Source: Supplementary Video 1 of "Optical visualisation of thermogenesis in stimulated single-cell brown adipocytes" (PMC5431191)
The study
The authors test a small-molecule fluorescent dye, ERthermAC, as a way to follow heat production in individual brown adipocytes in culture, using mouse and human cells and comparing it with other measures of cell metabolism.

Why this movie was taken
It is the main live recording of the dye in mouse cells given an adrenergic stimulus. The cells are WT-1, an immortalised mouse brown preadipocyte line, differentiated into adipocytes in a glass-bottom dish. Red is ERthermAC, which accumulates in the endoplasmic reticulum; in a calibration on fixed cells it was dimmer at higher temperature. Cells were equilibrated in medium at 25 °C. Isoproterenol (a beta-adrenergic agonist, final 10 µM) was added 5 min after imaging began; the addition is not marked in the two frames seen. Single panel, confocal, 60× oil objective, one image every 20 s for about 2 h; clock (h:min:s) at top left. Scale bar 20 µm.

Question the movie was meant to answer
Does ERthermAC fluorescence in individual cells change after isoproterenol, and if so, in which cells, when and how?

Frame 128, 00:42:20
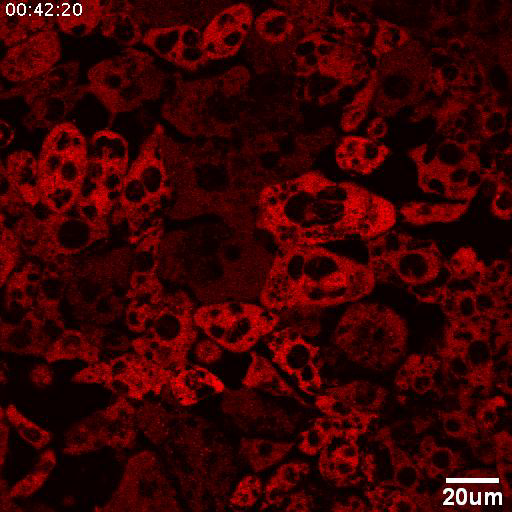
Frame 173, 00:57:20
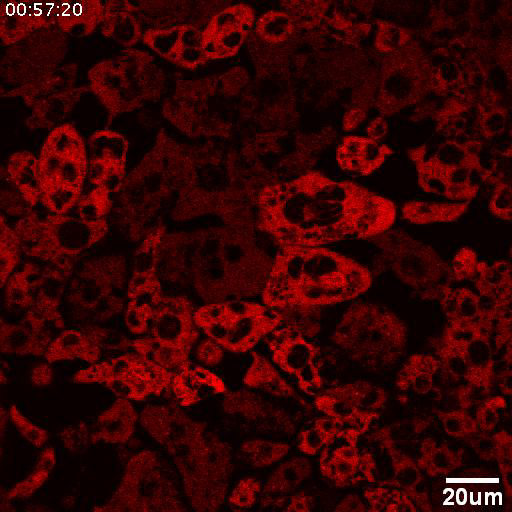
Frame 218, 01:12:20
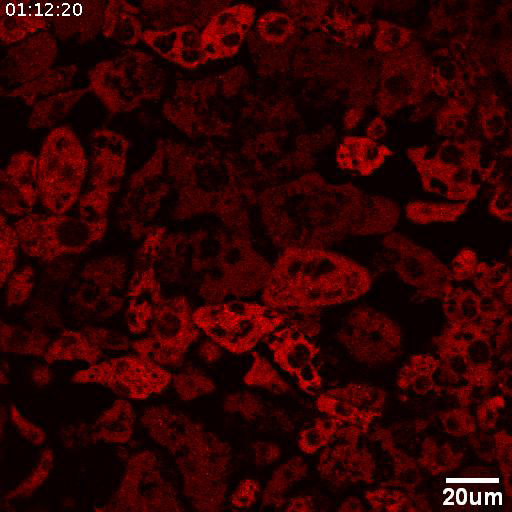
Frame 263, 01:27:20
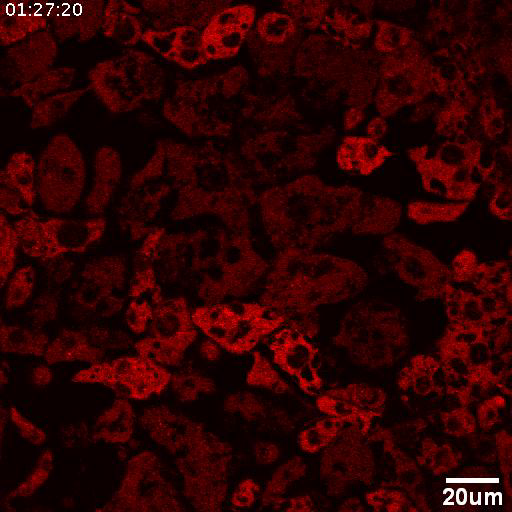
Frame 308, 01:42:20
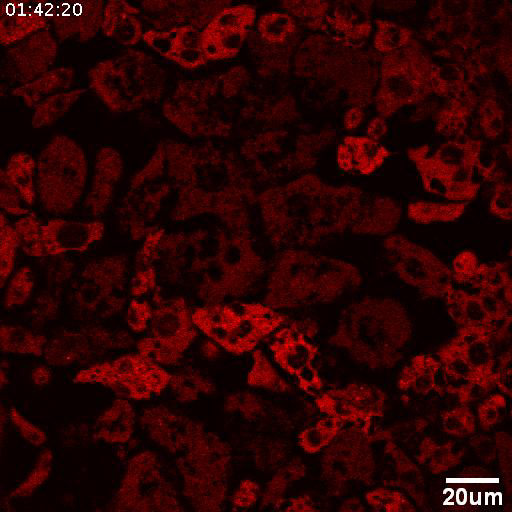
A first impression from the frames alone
In slow responders, the dye-excluding spaces blur before most of the ERthermAC signal is lost. At frame 195 the oval and elongated cells are bright with crisp dark spaces. By frames 216-218 the spaces are shrunken or blurred while the oval cell still keeps about four-fifths of its signal and the elongated cell about two-thirds. The deep loss comes later, by frames 236-247. The tapered cell likewise pauses after a small loss with its spaces already blurred. The fast responders compress these steps into a few minutes, so slow cells may reveal the order: ER or cell-height reorganisation first, most of the dimming second. If so, dimming may partly follow a structural change rather than report warming directly. Heat alone gives no obvious reason for nuclei and droplets to stop excluding dye first.

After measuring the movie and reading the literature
Slow cells' early blurring is mostly field-wide
In three slowly responding fat cells the dark spaces do look blurred while the dye is still fairly bright, but five cells that never dim blur slightly at the same moment, and the movie does not show that blurring comes before most of the dimming.

The deciding tests, a z-stack and a simultaneous temperature-insensitive ER marker, do not exist for these cells. What follows is what one optical section can say.

The reader saw slow-responding brown adipocytes blur their dye-excluding spaces while still fairly bright, and proposed structure first, dimming second. The picture is real in three of three cells: at frame 218 the oval, elongated and tapered cells keep 0.74, 0.65 and 0.77 of their signal and their spaces look fainter.

The order is not established. Contrast normalised to cytoplasm begins to fall within three frames of the signal in nine of nine responders and reaches half loss later in eight. In the three slow cells, though, the order flips with the chosen endpoint, so for them it stays unresolved.

Frames 216-218 look blurred partly because the whole field is. Five of five cells that never dim brighten in their spaces by about 0.055 of cytoplasm at these frames, with slightly softer edges, then partly recover. A focus shift is the simplest cause, inferred. Spaces also have a signal floor, so dimming alone flattens them. Floor plus field-wide blur predicts contrasts of 0.63, 0.73 and 0.75; the movie shows 0.59, 0.75 and 0.71.

Some measurements run the other way. Space filling in the oval (0.091) and tapered cell (0.082) exceeds that of non-responders. Their dark area shrinks faster than their signal. In human cells, texture leads the mean by 20-80 s in three of five fields. A modest cell-autonomous lead in some slow cells is therefore not excluded.

Elsewhere, dye loss leads contrast loss in the one Video 2 cell. In the one ER-pHluorin cell the signal jumps first and spaces fade one to two minutes later, while DIC still shows nuclei and droplets. A real shape or focal change thus accompanies activation; its mechanism is untested.

The source paper already reports thinning or shrinkage in parallel with dimming (Fig S8) and shows the ER-pHluorin change (Fig S16). The group's later paper places mitochondrial fission and a pH wave seconds before ERthermAC loss (PMC5518710). The passages and figures I saw do not measure space contrast. Fig S7 and the JC-1 figures and movies were not opened.

Whether dye intensity reports temperature alone is a fair worry, given the shallow calibration near 25 C and the authors' own caveat, but this finding adds little to it.

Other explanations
1. Reorganisation first, most dimming second (the reader). For: extra filling in the oval and tapered cells, dark-area shrinkage ahead of signal, early-endpoint half-times, texture lead in 3 of 5 human fields. Against: onset together in 9 of 9, K later in 8 of 9, Video 2 cell, field-wide blur. About 0.15.
2. Dye leaves the ER and enters the spaces. For: the parent dye's alpha-chlorine was removed, so reversible binding is plausible (inference). Against: space signal rises only 0.02-0.08 of cytoplasm at half-dimming, and large spaces of fast responders stay dark. About 0.05 as main cause.
3. Pure warming, no structural change. Against: DIC and ER-pHluorin changes; calibration is -1.07%/C near 25 C against a 60-70% fall here, which the authors call surprising at first sight. Temperature is not testable in this movie. About 0.05.
4. Bleaching or lateral drift. Against: drift <=0.15 px; non-responders keep 0.91-1.02.

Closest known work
Nearest: PMC5518710 (opened by passages). Same WT-1 / isoproterenol system, ERthermAC with mito-pHluorin (n = 11): a pH wave, with mitochondrial fission and swelling, is followed a few seconds later by the ERthermAC fall; ER signal fragments in phase 2. Different: organelle structure at second scale, not dark spaces fading minutes ahead.
PMC5431191 (source, opened): shape change parallel to dye loss; contrast timing not measured.
PMC9434161 (opened by passages): treats ERthermAC intensity as qualitative; does not address blurring.
PMC4204065, PMC3983686: seen in search only.
Left as new: only an unexplained extra space filling in 2 of 3 slow cells, not established.

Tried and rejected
Nine mask/background settings; endpoint sensitivity (order in slow cells not robust); fixed-floor null; non-responder correction. Adaptive dark-area measure: favours the reader in the oval and tapered cells, but is thresholded, affected by the field-wide blur, and unstable in the elongated cell because its outline shrinks. DIC droplet decorrelation in Video 2 starts before the dye (10% at f67 vs f73); not used because the neighbour cell in Video 7 decorrelates too. Single-space half-times are noisy where spaces move. Video 5 field F was left out of the half-time table.

